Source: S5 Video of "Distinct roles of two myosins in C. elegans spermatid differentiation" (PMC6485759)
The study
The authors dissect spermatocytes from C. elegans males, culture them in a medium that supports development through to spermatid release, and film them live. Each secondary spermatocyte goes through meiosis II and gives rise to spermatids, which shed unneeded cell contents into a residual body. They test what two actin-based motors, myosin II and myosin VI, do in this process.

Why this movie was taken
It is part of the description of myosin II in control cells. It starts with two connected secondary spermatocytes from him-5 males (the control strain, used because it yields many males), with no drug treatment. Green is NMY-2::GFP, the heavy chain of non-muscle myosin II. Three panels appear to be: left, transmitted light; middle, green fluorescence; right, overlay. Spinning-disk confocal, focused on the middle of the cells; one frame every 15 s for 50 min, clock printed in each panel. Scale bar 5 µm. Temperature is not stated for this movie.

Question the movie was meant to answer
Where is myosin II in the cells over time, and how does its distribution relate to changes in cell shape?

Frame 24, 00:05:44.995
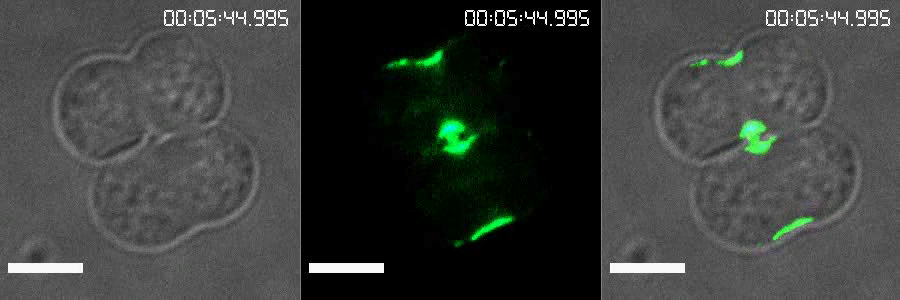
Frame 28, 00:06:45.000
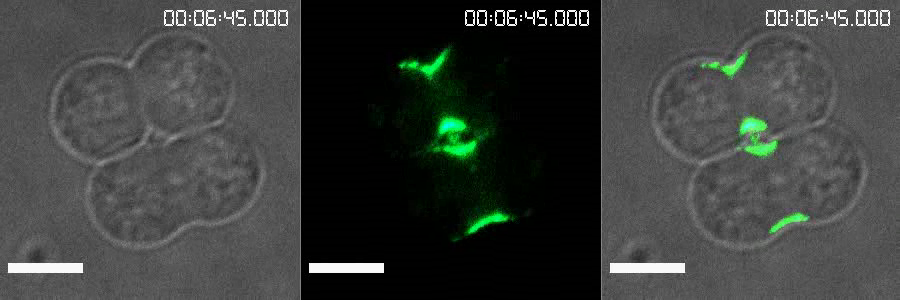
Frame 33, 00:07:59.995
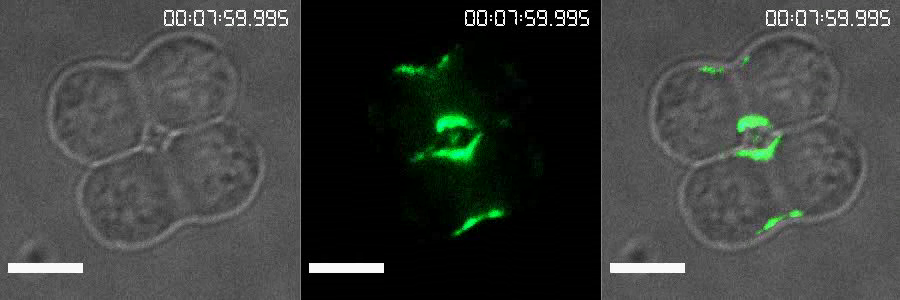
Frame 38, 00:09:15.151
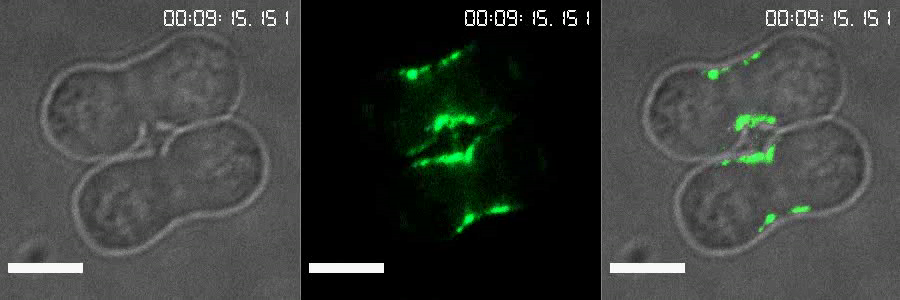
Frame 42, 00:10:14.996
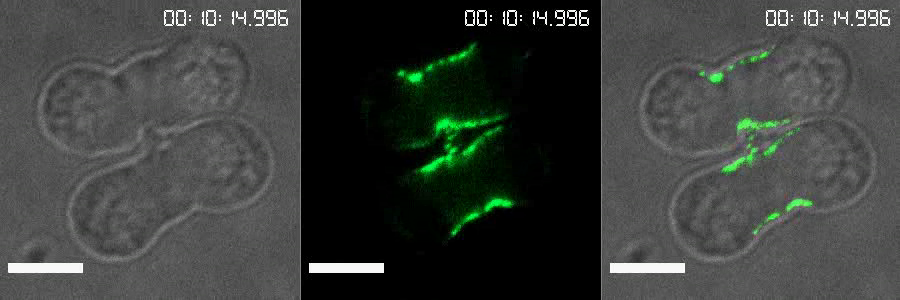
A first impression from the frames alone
Diffuse myosin II becomes confined to the middle before any visible barrier separates it from the lobes. The frames show diffuse NMY-2 almost confined to the middle by 9:15 to 11:15, with granular material in the lobes, while the two regions are still broadly continuous and wide necks remain. A freely diffusing protein should even out over micrometres within seconds to minutes. Inference: NMY-2 is retained by binding to a middle actin mesh, excluded from densely packed lobes, or actively carried. Bleaching cannot make this spatial difference.

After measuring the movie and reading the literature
Myosin II leaves future sperm before they close
While a dividing worm sperm precursor is still open from end to end, the faint myosin II in its interior drops in the two future sperm and stays in the middle part that will be thrown away, much as ribosomes and some other cell contents do.

When a C. elegans secondary spermatocyte finishes meiosis II, two future spermatids sit at its ends and a residual body swells between them. The first reader noticed that faint, non-cortical myosin II seems confined to the middle while the cell is still open, and asked why it does not even out.

The decisive tests of cause (free GFP, z-stacks, FRAP) are not available, so the mechanism stays untested. The pattern itself is real. In 2 of 2 cells of the main movie the interior lobe signal falls from about half of the middle level to about 0.15 of it, between frames 1-18 and 30-46, while the cytoplasm is still 4.0-4.7 µm wide at frames 42-46 and no lobe/middle border is visible. In-plane glare is excluded. The display is clipped to black, so the size is uncertain, but the fall survives hidden offsets of 5 and 10 grey levels in both cells. Out-of-focus cortex remains possible as a contributor. The middle was already richer at the start, so the gradient steepens rather than appears.

It repeats clearly in 1 of 2 cells of the other control movie and weakly in the second (0.53 to 0.37; 0.69 to 0.62 with an offset of 10). In the spe-15 mutant, one movie that begins too late for onset, the middle stays richer but less and less so (0.40, 0.44, 0.64).

Is NMY-2 specially retained? I first thought so, because later in S14 it is lower in the lobes than myosin VI, in 20 of 20 cell-frames. The baseline goes against that: NMY-2 was already lower in 27 of 28 cell-frames before the furrow, and at onset myosin VI drops as much or more (0.88 to 0.50 and 0.80 to 0.54). Only later does myosin VI recover in the lobes, when its bright bands and cortex may add light.

The simpler account is general sorting of cytoplasm. Mitochondria go to the lobes, ribosomes form a still sharper middle plug in 2 of 2 cells with open necks, and other stained proteins fill the residual body. Much of this may be crowding by organelles; that is inference.

The source paper already reports NMY-2 restricted to the residual body, its leak without myosin VI, and the sorting of ribosomes and mitochondria during expansion (Figs 2A, 2H, 7A, S3A, S3F). What is left is a time course of the interior NMY-2 pool before closure, in three clear cells. I found no open paper describing it; Winter 2017 could not be read.

Verdict: a confirmed observation, a partly supported interpretation, modest interest. Selective retention is possible, about one in five.

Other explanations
1. Selective retention of NMY-2 by the actin-rich middle or its cortex, beyond crowding. For: after frame 40 SPE-15's ratio recovers while NMY-2's stays low (2 cells). Against: at furrow onset (frames 36-39) SPE-15 fell as much or more (0.57x and 0.68x against 0.62x and 0.91x for NMY-2); NMY-2 was not below SPE-15 in 2 of 4 lower-cell frames; later SPE-15 discs can catch its bright bands (lower right disc 36 at frame 50). About 20%.
2. Out-of-focus cortex above and below the narrow middle. For: bright cortical NMY-2 lies there and no z-stack exists. Against: interior plateau, glare gone within about 1 µm in plane, lobes lose absolute signal. About 15% as main cause; likely a contributor, and it also biases the NMY-2/SPE-15 comparison.
3. Myosin VI gate across the neck as the cause of onset. For: full-width SPE-15 bands by frames 47-62 in S14; NMY-2 enters spermatids in spe-15 mutants. Against: the ratio is already down at frames 38-42 in the upper cell, before full bands; the spe-15 middle stays richer (lobe/middle 0.40, 0.44, 0.64 at frames 7, 9, 11; one movie). That rise with time fits a role in maintenance. About 5%.
4. Loss of soluble NMY-2 onto the furrow cortex: explains lower lobes and the falling lower middle, but not an interior excess by itself. Contributor. Active carriage: no direct evidence.

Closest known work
Nearest opened: the source itself, PMC6485759: same NMY-2 restriction, same sorting of other contents with the neck open, same leak in spe-15. Left as new: only the time course of the interior NMY-2 pool before closure, in 2 main-movie cells plus 1 clear S14 cell. PMC9713428 (opened): describes post-meiotic partitioning of ribosomes, ER and Golgi to the residual body; no NMY-2 in the passages read. PMC11040104 (opened at search words): restates the spe-15 defect; no NMY-2. PMC5612256 (Winter 2017): not in the open collection. PMC8021524: abstract only. Kelleher 2000: citation only.

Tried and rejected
My own first reading, that the NMY-2/SPE-15 difference in S14 shows retention beyond crowding: weakened by the baseline test, since the difference existed before the furrow and SPE-15 fell as much at onset. In-plane glare: rejected. Display clipping as the whole cause: rejected for the main movie in 2 of 2 cells, not for the lower S14 cell. Bleaching: cannot by itself give a lobe-only loss (inference), and the upper middle holds while its lobes fall. Myosin VI gate as cause of onset: disfavoured. The frame-level p value of about 5e-7 is not used, because frames of two cells are not independent.

